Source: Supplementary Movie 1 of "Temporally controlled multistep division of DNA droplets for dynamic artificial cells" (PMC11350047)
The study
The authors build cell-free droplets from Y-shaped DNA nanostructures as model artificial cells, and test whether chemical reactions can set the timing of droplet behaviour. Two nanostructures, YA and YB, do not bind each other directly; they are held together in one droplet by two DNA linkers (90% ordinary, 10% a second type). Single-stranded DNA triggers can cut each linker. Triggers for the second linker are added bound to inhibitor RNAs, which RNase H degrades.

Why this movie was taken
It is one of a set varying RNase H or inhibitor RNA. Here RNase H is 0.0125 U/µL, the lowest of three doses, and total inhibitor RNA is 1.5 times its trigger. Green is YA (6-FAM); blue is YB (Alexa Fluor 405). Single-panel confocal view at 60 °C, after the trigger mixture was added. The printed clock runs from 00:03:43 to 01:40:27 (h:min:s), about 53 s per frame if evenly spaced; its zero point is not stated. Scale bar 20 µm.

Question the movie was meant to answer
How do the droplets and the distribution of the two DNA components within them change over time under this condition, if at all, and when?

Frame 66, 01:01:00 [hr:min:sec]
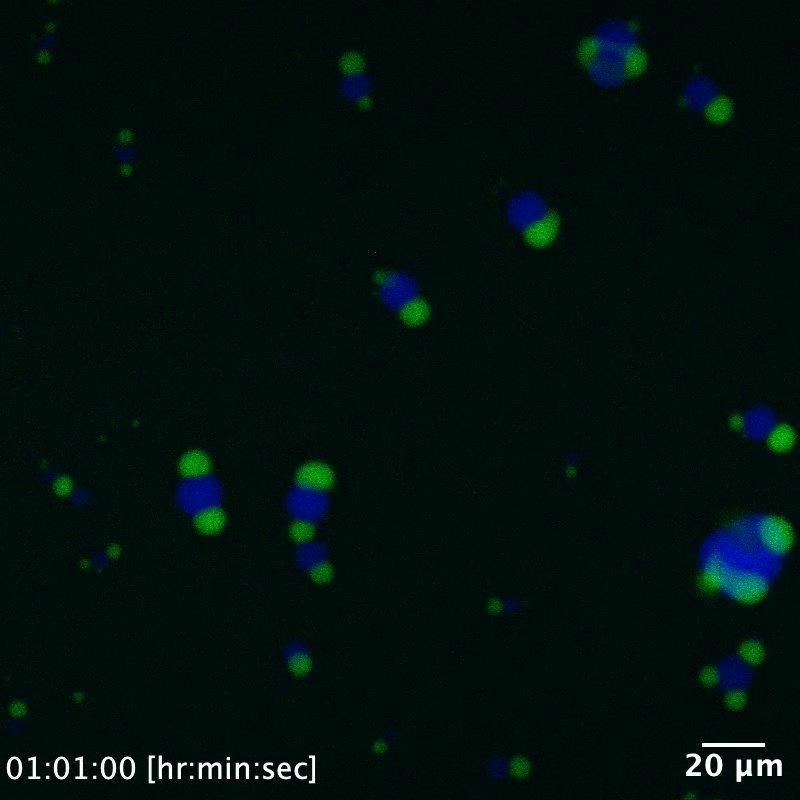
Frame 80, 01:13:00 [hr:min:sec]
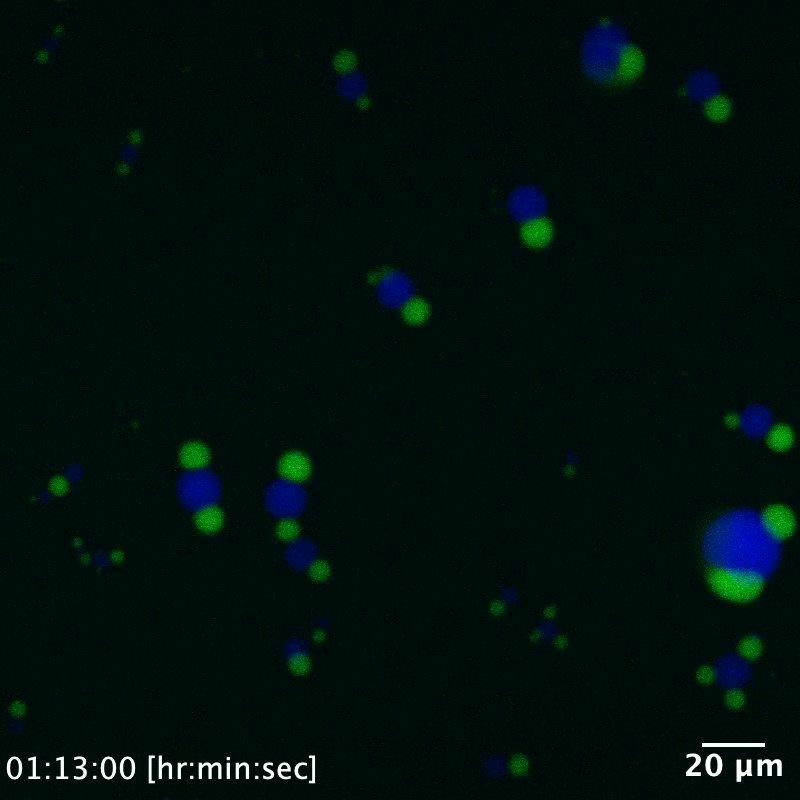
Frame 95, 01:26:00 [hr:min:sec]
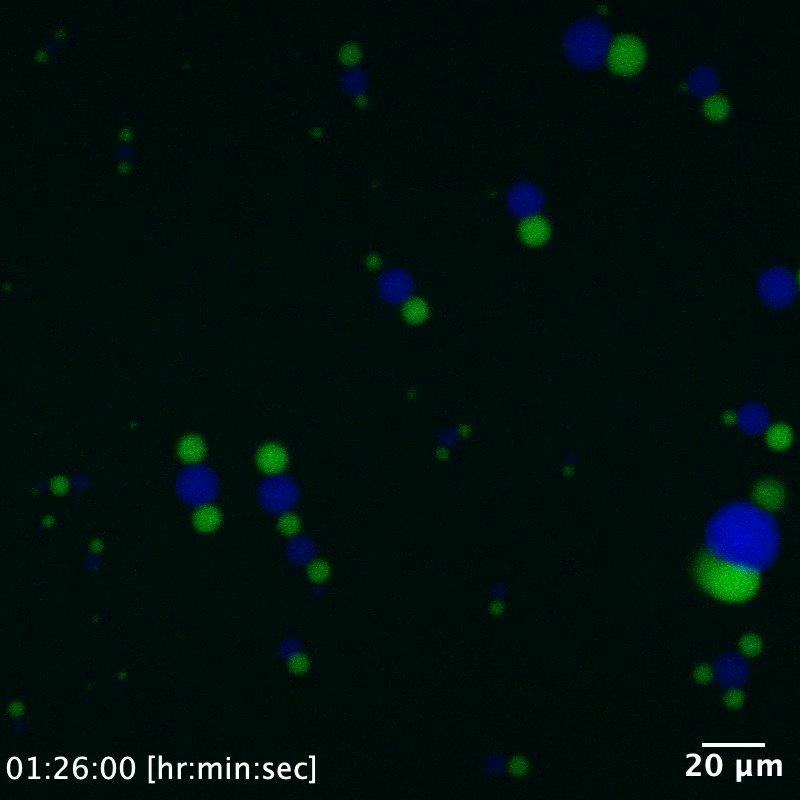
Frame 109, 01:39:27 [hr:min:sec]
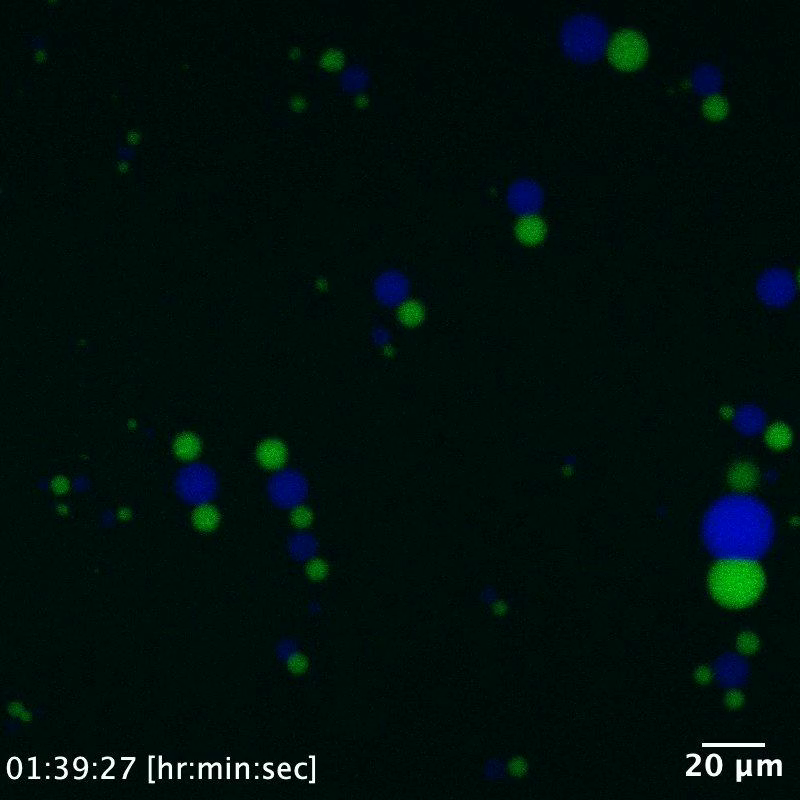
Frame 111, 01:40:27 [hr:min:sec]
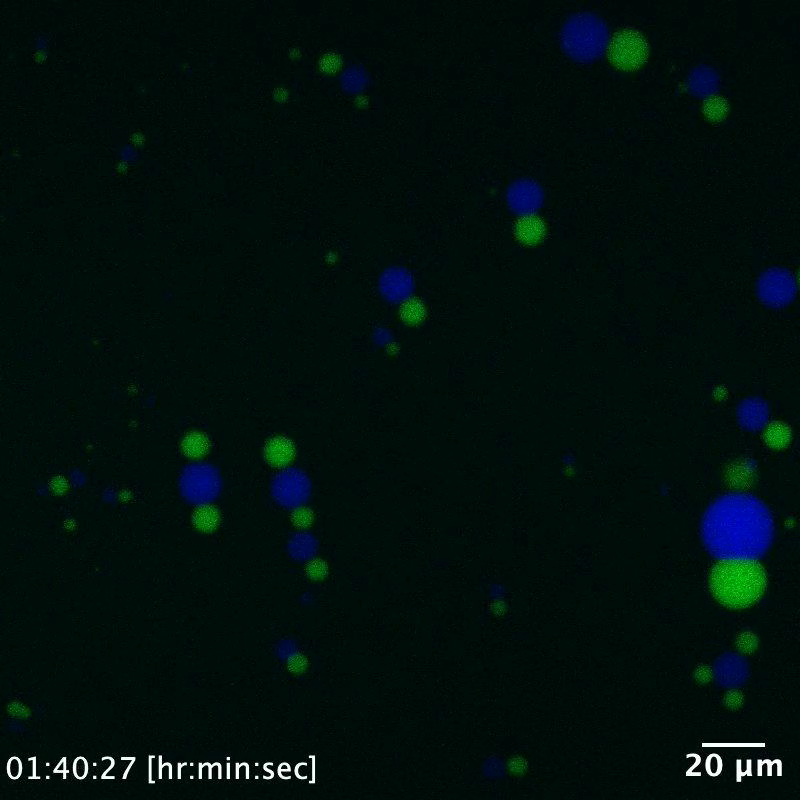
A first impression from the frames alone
A hidden YA cap appears to slide around the large YB sphere and join the lower YA. Seen: a blurred YA haze lies at the top of YB near 01:01, at its upper left near 01:07, at its left near 01:15–01:21, and runs into the lower YA cap near 01:24–01:29. By eye it travels about 120° around YB. The sharp upper YA bead turns only about 30° the same way over that interval and the lower YA hardly moves, so whole-body rotation in the plane does not explain it. Inference: YA can move over YB on a mobile contact. The later growth of the lower YA into a near-sphere may then partly reflect added YA, not only falling YA–YB adhesion as the notes say.

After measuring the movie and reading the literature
Hidden DNA lobe merges across another droplet's surface
In one large splitting DNA droplet, an out-of-focus green lobe lying against the blue sphere becomes bridged to a neighbouring green cap and is drawn into it, and the merged cap rounds up at a rate close to that of ordinary fusing green droplets in the same movies.

When the linkers holding YA and YB together are cut, YA gathers into lobes on the outside of YB. The first reader saw, in the largest body of Movie 1, a blurred YA haze that seemed to travel around YB and join the lower cap. In that one body the haze is real. Its brightest angle goes from 99° in frame 65 to 177° in frame 83, then becomes a shoulder of the lower cap. The lower cap stays near 247-262° and the upper bead turns 40-50°, mostly later, so in-plane rotation cannot explain it.

What cannot be tested comes first: there is no z-stack, so the hidden route, an earlier hidden link and true volume stay unknown. The tests that could be run change the story. The body tumbles between frames 64 and 65 while most neighbours hardly move. Before contact, haze (+12°) and lower cap (+11°) turn together, which speaks against free sliding. A bridge fills the in-plane gap at about 01:06-01:12, and the haze then shifts about 66° and is absorbed. The better description is contact, coalescence and rounding along YB.

The lower YA gains 56% in area, whereas a doublet loses 27% and an in-focus merger loses 23% while rounding. Added YA is therefore likely, though movement into focus contributes by an unknown share.

I then tested the mechanism by rate. Five YA fusions in Movies S3-S5 relax at 25-30 s/µm. In Movie 1 an in-focus merger on YB gives 32-41, the upper body 38-59 and this body's late phase 43-50. That is near ordinary fusion, but two results go against a simple picture: Movie 1 is somewhat slower throughout, and the whole episode in this body is not one relaxation, appearing about five times slower if forced. Remaining linkers, drag or tumbling could explain that; none is tested.

Repeats: two more Movie 1 bodies merge YA lobes on YB, and 2 of 4 other movies show a blurred lobe joining (S4, S5). S2 is equivocal, and the inspected S3 body keeps its caps separate.

The source passages describe division and its timing. Fig. 4 stills imply that lobes coarsen, but the overlap ratio does not track lobes. The nearest opened paper, PMC10044877, already measures fusion of Y-motif DNA droplets. What is left is that this ordinary fusion takes place on the other phase during division. Whether it competes with detachment to set daughter number is untested.

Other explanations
Probabilities are for each as the main cause; the first is nested in the best explanation.
1. One YA band already joined to the lower cap outside the plane and retracting: about 40%. For: tail-like pull and bridged YA in the upper body. Against: in-plane gap in frames 65-71. Cannot be excluded without z.
2. Rigid rolling of the whole body: about 12%. For: the tumble at frames 64-65, and the upper bead turning 40-50° and defocusing. Against: angles between all YA parts change and two signals become one.
3. Lower cap rolling into focus without added YA: about 5%. For: it could explain part of the area rise. Against: the cap is sharp at 247-262° while the haze is more than 100° away.
4. Light from an unrelated droplet: about 2%. Against: the haze hugs YB and vanishes into the cap; no droplet leaves.
5. Refocus, bleaching or scaling: about 1%. Against: neighbours unchanged at the jump; control YA falls.

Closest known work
PMC10044877 (opened, passages): Sato and Takinoue measure fusion of single-component Y-motif DNA droplets, complete in up to several minutes, with 0.9-26.3 s/µm across sticky ends (5.5 for 8 nt at 63 °C). Same: liquid fusion of the same class of droplet, analysed by aspect-ratio decay as I did. Differs: no second phase, no linker cleavage, free collisions. My rates (25-59 s/µm) are at or above its slow end; sticky end, temperature and solution are not matched, so this is only a rough comparison.
PMC11350047 (source, opened in part): same system and movie; reports division and timing, not lobe merging.
PMC12232295 and PMC12716314 (abstracts only): wetting in multiphase coacervates; different materials.
PMC9178917 (abstract only): simulated Janus droplet formation.
Earlier two-phase DNA droplet papers did not appear in my searches and remain unchecked.
Left as new: like-with-like fusion seen on the surface of the other phase during division, in a few bodies.

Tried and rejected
Refocus or splice as main cause of the frame 64-65 change: rejected. Near-duplicate frames recur about every eight frames, so speeds are approximate and use 53 s per frame in Movie 1 and 60 s assumed in the others. A volume fit was dropped: one plane does not support it. The first chain-body track in a check followed the wrong bead and was discarded and redone in a check. The upper-body region in a check was misplaced and redone in a check. Haze centroids after about frame 91 were ignored. On-YB against near or off-YB fusion in the other movies showed no difference (29 and 27 against 25-30 s/µm), so a strong slowing by YB contact is not supported there. First-version correction: the body's jump is up and to the left.

